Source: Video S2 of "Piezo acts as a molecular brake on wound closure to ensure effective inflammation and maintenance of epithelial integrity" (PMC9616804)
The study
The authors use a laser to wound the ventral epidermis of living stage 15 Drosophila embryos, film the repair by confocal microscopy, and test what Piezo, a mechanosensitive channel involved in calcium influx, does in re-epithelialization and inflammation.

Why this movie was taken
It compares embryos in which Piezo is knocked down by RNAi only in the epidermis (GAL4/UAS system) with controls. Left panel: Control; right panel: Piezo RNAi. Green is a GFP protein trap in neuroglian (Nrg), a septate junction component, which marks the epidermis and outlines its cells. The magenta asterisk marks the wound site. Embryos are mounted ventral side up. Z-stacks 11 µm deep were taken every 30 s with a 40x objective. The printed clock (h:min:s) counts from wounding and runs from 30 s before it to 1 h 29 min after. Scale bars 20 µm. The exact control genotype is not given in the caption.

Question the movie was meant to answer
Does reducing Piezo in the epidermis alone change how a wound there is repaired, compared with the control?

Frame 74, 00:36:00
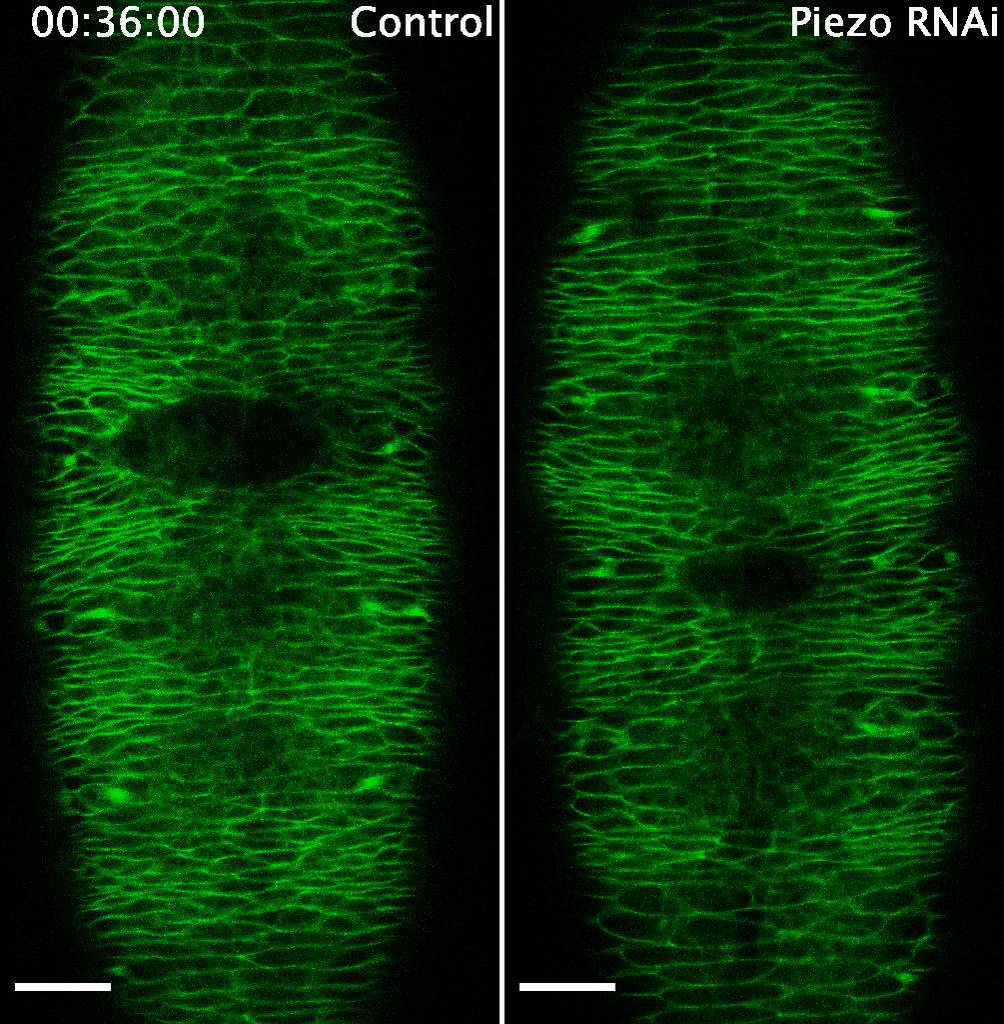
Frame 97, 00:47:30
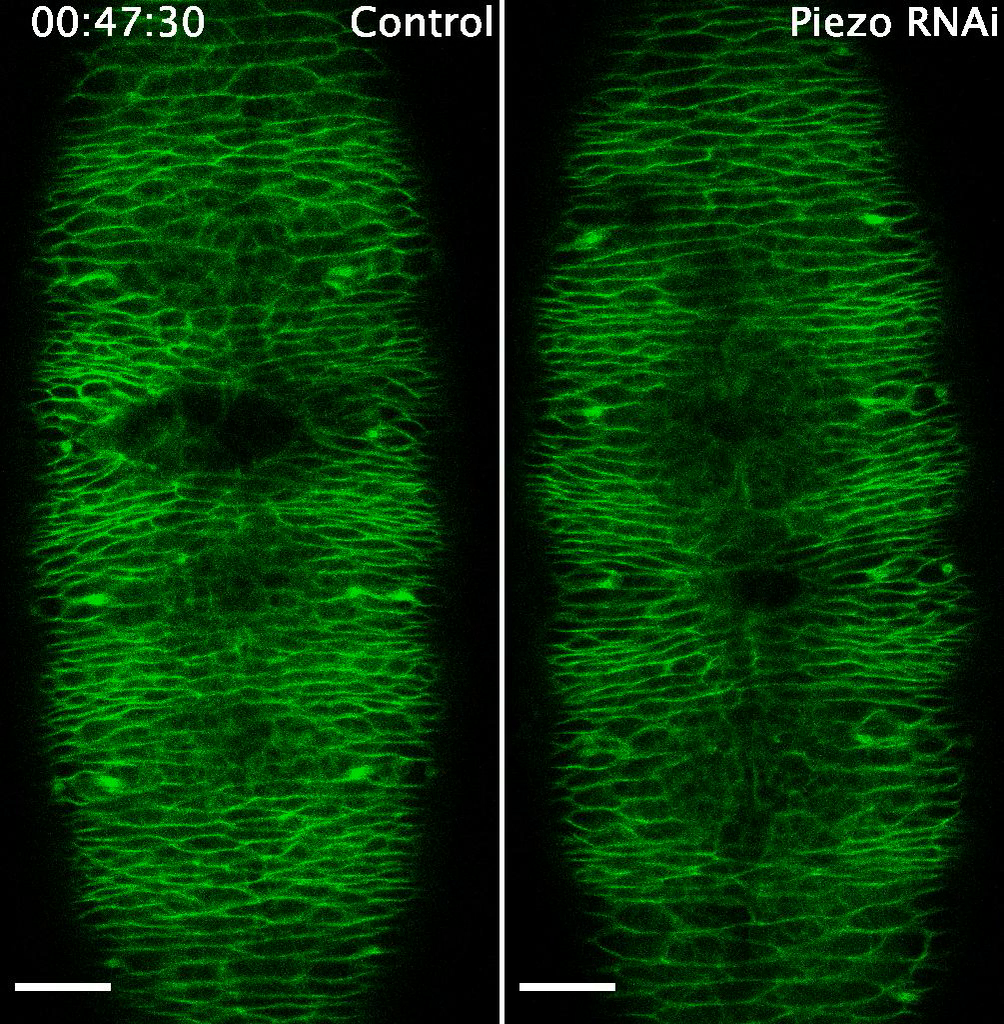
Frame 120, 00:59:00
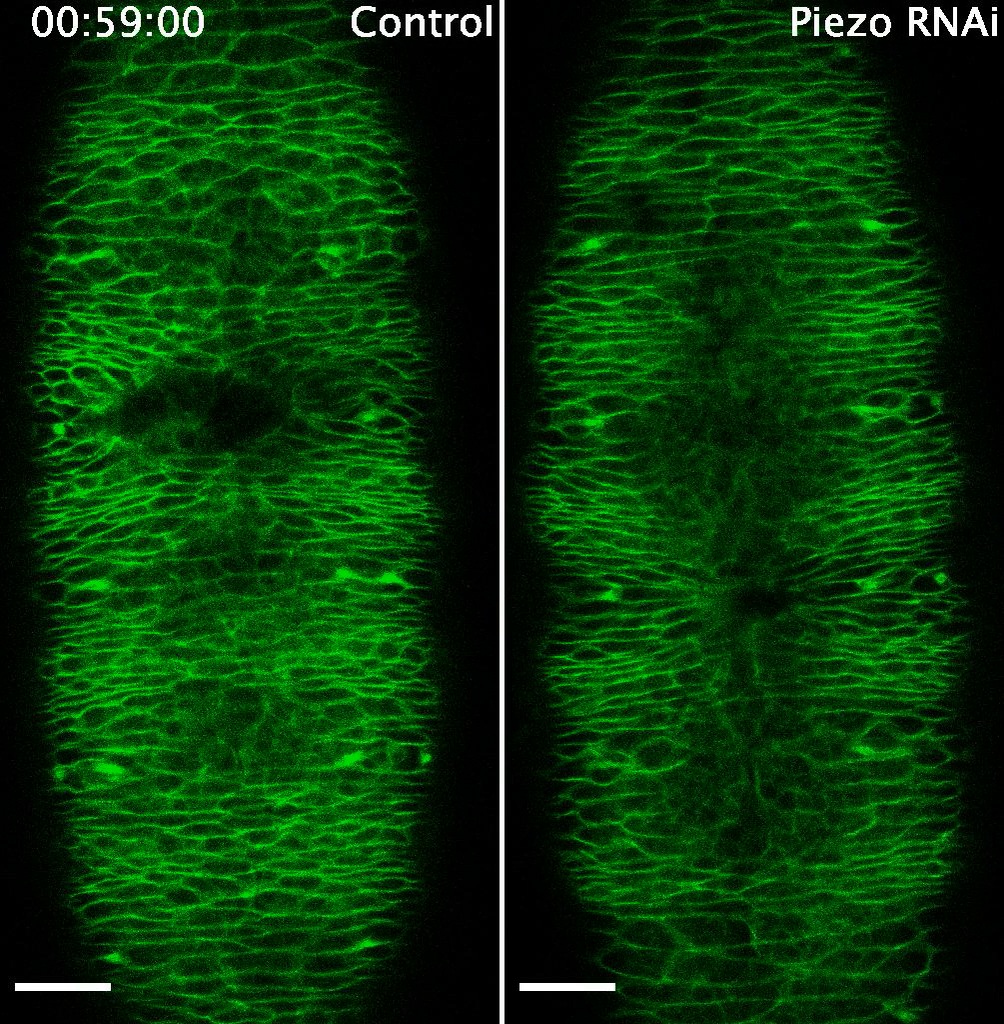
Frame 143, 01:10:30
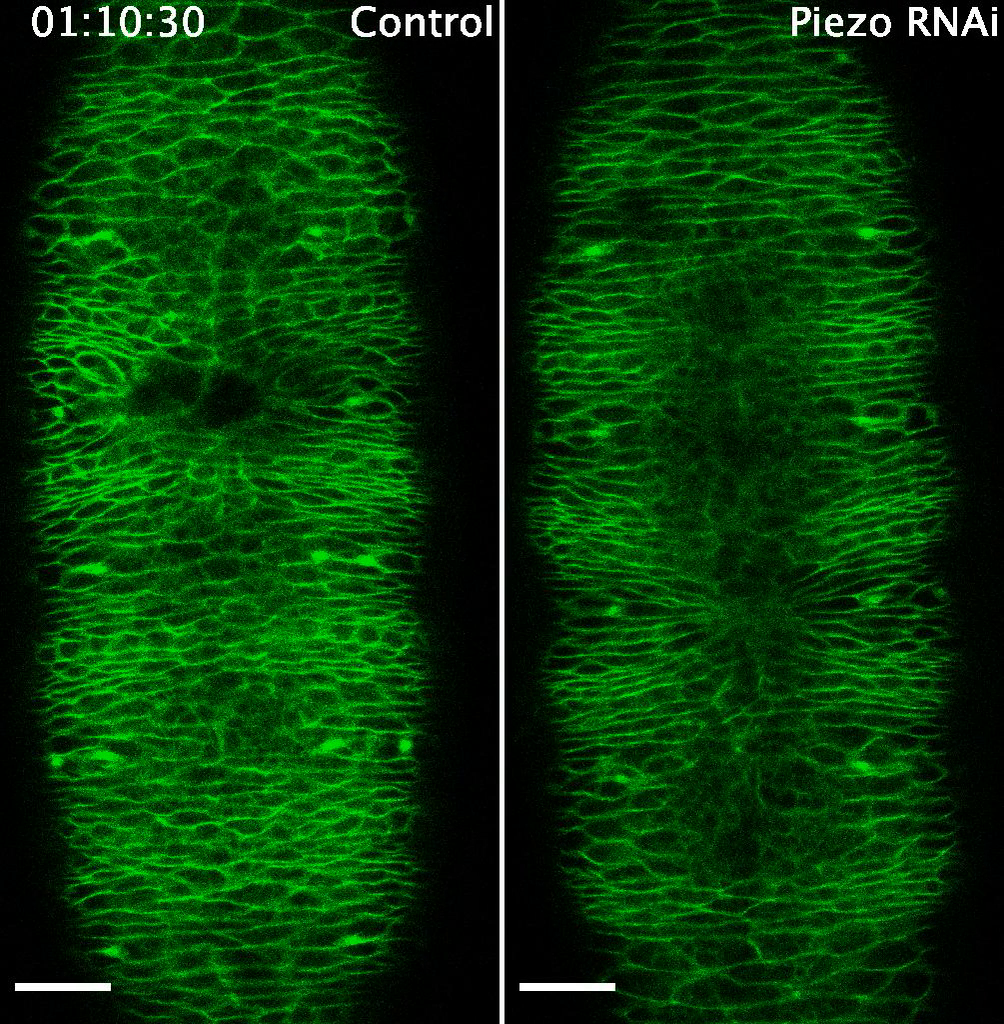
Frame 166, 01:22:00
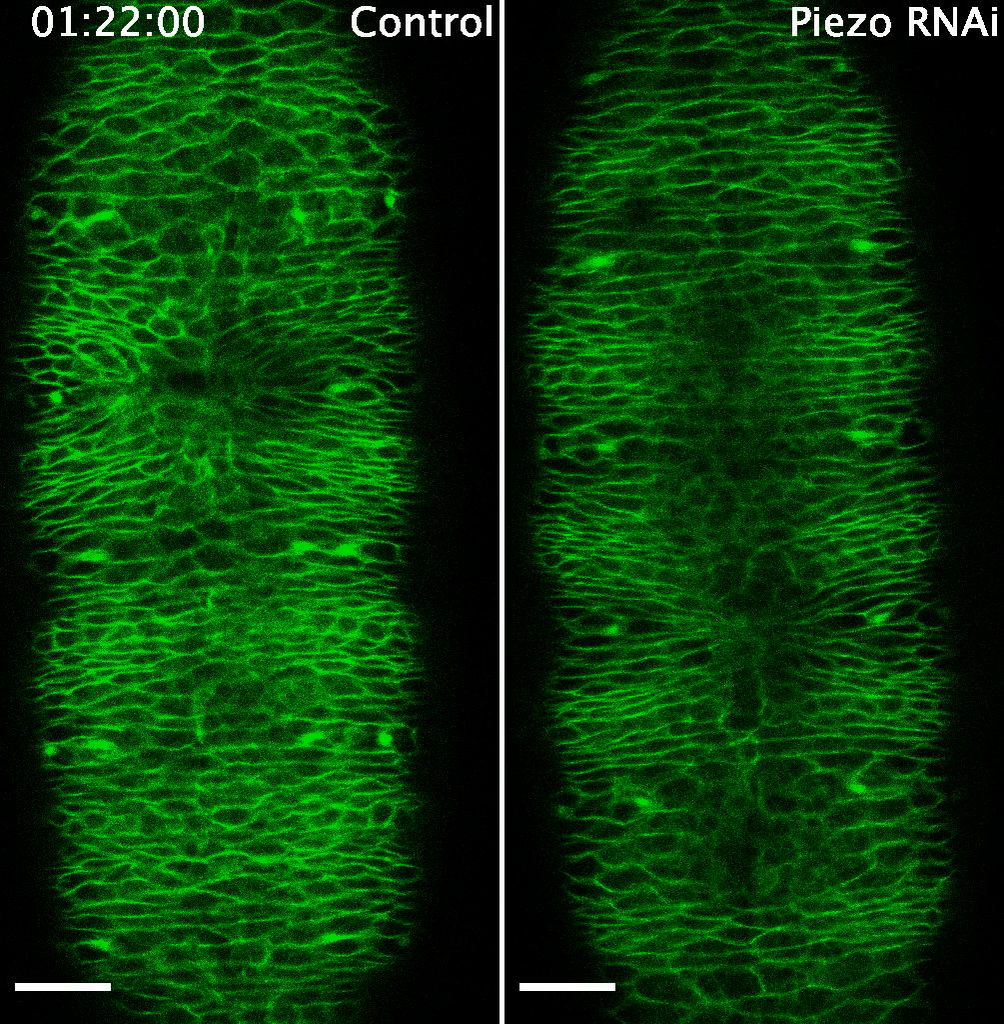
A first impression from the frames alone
A midline strand bridges the control gap just as its slow phase ends. Seen: a thin Neuroglian-outlined strand projects from one long margin at about 29 min, crosses the gap from about 62 min and divides it into two lobes. Margins barely change from 47:30 to 59 min, and fast shrinkage follows the crossing. No comparable partition is evident in the knockdown. Inference: midline cells or edges may meet first, turning one long gap into two short ones and releasing the stall. The strand could equally be deeper midline tissue exposed as the wound surface rises into focus, and its timing may be coincidental.

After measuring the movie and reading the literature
Midline strand in one wound, role unproven
A faint strand does divide one healing fly-embryo wound near the midline, but it hardly grows, the pause in closure is much softer than first described, and two other wounds with no visible strand also speed up late, so there is no good evidence that it restarts closure.

What could not be tested comes first: the movie is a flat image with one embryo per condition, so the strand's depth and any causal role are untested. The stated refuter, acceleration without a bridge, could be tested, and it went against the claim, though less cleanly than I first reported.

The strand is real in this one control wound (1 of 4 independent wounds in this form). It hangs from a bright midline junction on the upper margin from about 25-31 to about 80 min and drifts with it. It does not behave like a growing bridge: it stays mostly 6-9 um long while the gap beside it shrinks from 21 to 13 um, so it spans mainly because the margins approach. Mid-gap contrast stays raised from 62-64 min, and an unbroken trace appears at 70-72 min.

The stall is softer than described. Relative thresholds show a near-flat stretch at 45-57 min and then faster loss. A stricter dark-hole measure shows closure slowing from 14 to 5.6 um2/min, rising to 10 at 57-63 min, dropping to 5, and rising again at 72-78 min. There is no single release at the crossing, although both rises fall near stages of it.

Neither of the two wounds without a visible strand needed one to speed up late. The knockdown goes from 3.0-3.5 to 7.5 um2/min at 57-63 min, the Piezo-/- wound from about 4.5 to 8 um2/min at 49-55 min. I withdraw the flat knockdown stall of my first draft, which the strict measure and watershed contradict. These late rises are also partly suspect, because the floor of a small hole brightens. The Video S1 control is crossed by a curved line only at about 74-82 min, and is still open at 89 min. Video S4 repeats the S1 embryos.

Identity is open. A stretched midline cell, or subepidermal material bordering the laser-damaged core, fit about equally. Macrophages fill control wounds, but their membranes do not coincide with Nrg lines in S4. In Fig. S2D a control wound keeps a single myosin ring around internal material, which favours structures inside the gap over a divided edge.

Figures 1-4, the Fig. S2 page and the supplement text mention no midline strand. The nearest paper opened, PMC3994776, describes edges knitting by filopodia, not a midline partition. What is left is a minor unexplained feature of one embryo; a z-reslice would settle its depth.

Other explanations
(1) Midline epidermal bridge splits the gap and releases a stall: FOR, timing in 1 embryo, attachment at the notch. AGAINST, 2 of 2 strand-free wounds also speed up late, no sustained fast phase in the control by the strict measure. About 8%. (2) Midline epidermal cell or junction stretched into the gap, no effect on rate: FOR, notch, midline seams at other wound margins. AGAINST, very low contrast. About 42%. (3) Deeper tissue or debris at the edge of the damaged core: FOR, honeycomb inside other wounds, bright/dark border, single myosin ring around internal material in Fig. S2D control. AGAINST, follows the upper margin. About 38%. (4) Macrophages packing the wound with Nrg material between them: FOR, S4 control and Fig. 3H show macrophages filling control wounds as rounded compartments, with vertical processes across the core in S4 at about 46-72 min. AGAINST, fine-scale Nrg and macrophage signals are weakly anticorrelated in the gap (-0.05 to -0.22); macrophages are not labelled in this movie. About 12%. (5) Noise or splicing: excluded. (6) Late speed-up produced by thresholds in a brightening, nearly closed hole: partly likely, see checks.

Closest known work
Nearest opened: PMC3994776 (opened by keyword): Drosophila embryo wounds close by an actomyosin cable with filopodia that 'finally knit the wound edges together', plus junction shrinking and intercalation of A-P cells. Same kind of wound; left as new only an Nrg strand at the midline of one wound, of unknown depth. PMC9616804 (opened): same movies; faster closure, intercalation, myosin heterogeneity, macrophage recruitment; no midline partition found. PMC7428013 (opened by keyword): macrophages lie between epidermis and nerve cord at the ventral midline and wounding affects the nerve cord; supports deeper sources of signal. PMC4962468 (opened by keyword): Plexin A in epithelial repair, nothing on strands in the passages read. PMC5339884 (abstract only): zippering in dorsal closure. PMC4309897 (abstract only): gap closure over non-adherent areas. Eight searches (37 with two or more per round) found no report of a midline strand dividing ventral wounds; search covers titles and abstracts only.

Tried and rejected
My own first argument, that the knockdown shows the same flat stall at 45-57 min, is withdrawn: it came from looser thresholds that probably merged dim midline tissue; the strict measure shows steady decline with a late pick-up. Piecewise fits unreliable: lower-margin jumps, and loss of the hole. Watershed (a check printed nothing; a check failed on S1 Piezo-/- and drew partial outlines in both controls). Automatic bridge score did not separate control (0.43-0.70 at 46-60 min) from knockdown (0.42-0.64), so absence of a strand in the knockdown rests on averaged frames. In S1 Piezo-/- it rests on; the a check crop missed that wound. First macrophage crop missed the wound, redone in a check. Whole-outline area in S1 control could not be measured by threshold (regions reach the crop edge).

